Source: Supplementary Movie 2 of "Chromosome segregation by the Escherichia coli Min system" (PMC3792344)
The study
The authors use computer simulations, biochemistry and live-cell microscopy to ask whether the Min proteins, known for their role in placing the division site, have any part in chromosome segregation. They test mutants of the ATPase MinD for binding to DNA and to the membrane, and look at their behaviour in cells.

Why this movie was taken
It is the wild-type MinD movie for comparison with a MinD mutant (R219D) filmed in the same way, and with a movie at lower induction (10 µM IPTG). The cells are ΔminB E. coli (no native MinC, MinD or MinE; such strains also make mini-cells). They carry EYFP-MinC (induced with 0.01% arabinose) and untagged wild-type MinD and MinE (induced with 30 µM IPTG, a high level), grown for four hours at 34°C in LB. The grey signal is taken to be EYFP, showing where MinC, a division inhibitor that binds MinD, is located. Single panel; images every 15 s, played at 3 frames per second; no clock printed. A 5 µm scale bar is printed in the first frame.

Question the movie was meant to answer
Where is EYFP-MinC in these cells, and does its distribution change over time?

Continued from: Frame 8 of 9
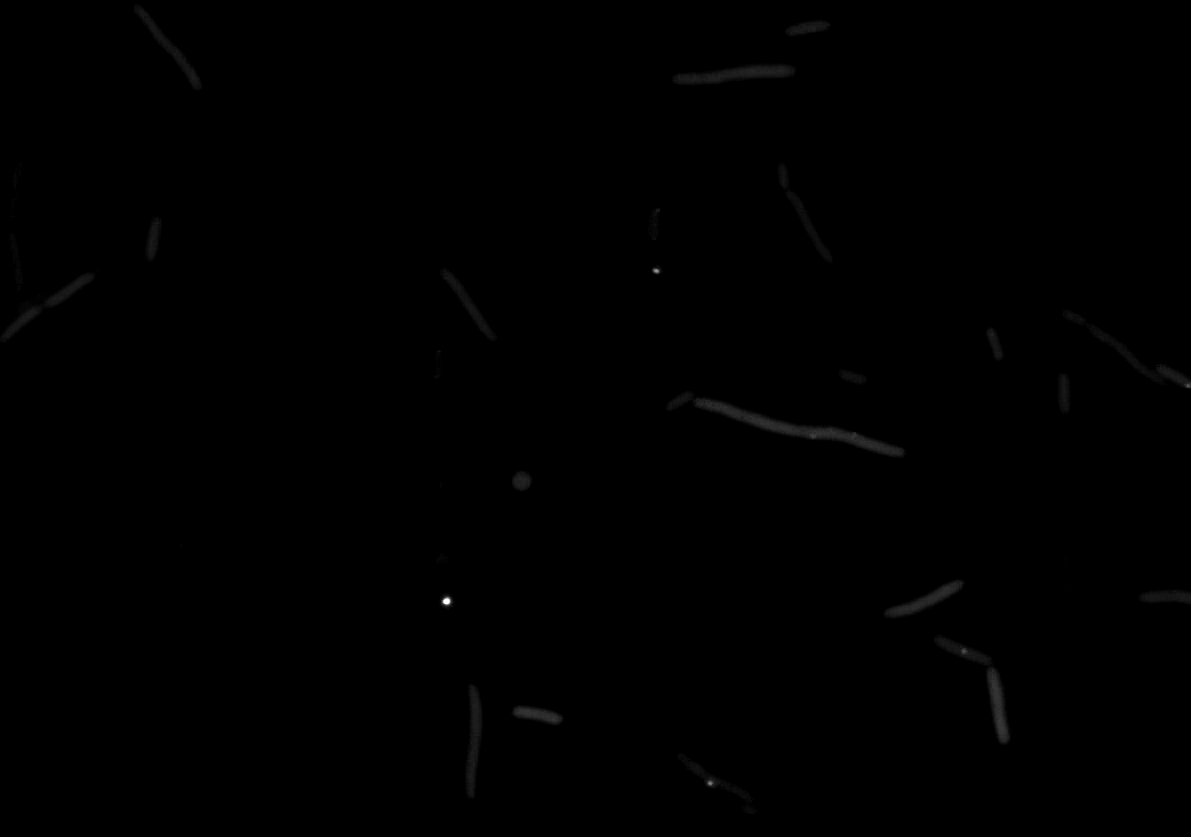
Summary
MinD-ATP dimers bind the inner membrane and recruit MinC, and MinE stimulates ATP hydrolysis and releases them. In normal cells this cycle keeps MinC moving between the poles. Here, only MinC is visible. At 0 s, most cells held EYFP-MinC at an even level along their length, with compact foci in a few. From 15 to 120 s the even pool persisted in most cells, losing about 44% to bleaching in an evenly labelled rod, while foci appeared, faded or shifted out of step between cells. Only about four in ten foci were still in place 15 s later. The long filament had two strong foci at 45 s, four weak ones at 75 s, one bright focus at 90 s and none clear by 120 s. Some rods dimmed as they gained a focus and refilled, at least partly, as they lost it, and in two of these the total signal stayed on its slow decline. MinC therefore probably exchanges between a diffuse pool and clusters, presumably with MinD and under MinE control. No broad polar zone swept across a cell, but in one dim rod the bright focus twice went from mid-length to the same pole.

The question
EYFP-MinC is mostly spread along the cell bodies, either in the cytoplasm or evenly over the membrane, and a minority of cells also carry compact foci at poles, cell edges or mid-length. Its distribution does change, but in most cells irregularly. The companion movie at 10 µM IPTG shows what regular cycling looks like at the same sampling: the balance between the two halves of well-separated bright rods swings by about 0.3–0.4 (complete transfer would be 2), against mostly 0.1 or less in the evenly labelled rods here. High MinD/MinE induction thus leaves MinC poorly polarised. Cycling is not wholly lost. The dim 4 µm rod has its bright focus near mid-length in frames 1, 2, 6 and 7 and at one pole in frames 3, 4, 8 and 9, a repeat after 75 s, and one short rod's focus changes pole between frames 4 and 6. Yet 15 s sampling can alias a faster cycle, and two rounds do not fix a period.

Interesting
First, several evenly and brightly labelled rods never show a clear focus, whereas many intense foci sit in dim bodies; the long filament is an exception. Cells may differ in their MinC, MinD and MinE ratios, with excess MinC staying diffuse. A dim cell at 10 µM IPTG also carries MinC as a compact focus that changes poles, so a small focus can be a Min zone and need not be an aggregate. The R219D movie, filmed in the same way, shows almost no such foci, so imaging alone is unlikely to create them, although its cells are brighter. I am moderately confident of the pattern and unsure of the cause. Tagging MinD and MinE and measuring levels per cell would test it.

Second, foci reuse sites. The long filament has one near mid-length in frames 2, 3, 6, 7 and 8, a short rod near its middle in frames 2, 3, 7 and 8, and a thin cell uses two sites about 1.8 µm apart. Membrane curvature, lipids, the nucleoid edge or the geometry of the Min pattern itself could favour these places. Confidence is moderate for the reuse and low for the cause; DNA and membrane stains with faster imaging would help.

Third, the compact bodies in the possible dim filament look like spaced Min zones. They lie 4.6 µm apart in frames 1 and 2 and 5.0 µm apart in frames 4 to 7, and new patches arise roughly midway between old sites. In filamentous *ftsZ* mutants MinD forms oscillating stripes with a spacing slightly longer than about 4 µm [PMC1484588]. Confidence is moderate, since its outline is barely visible. Phase contrast and one-second imaging would show whether it is one cell.

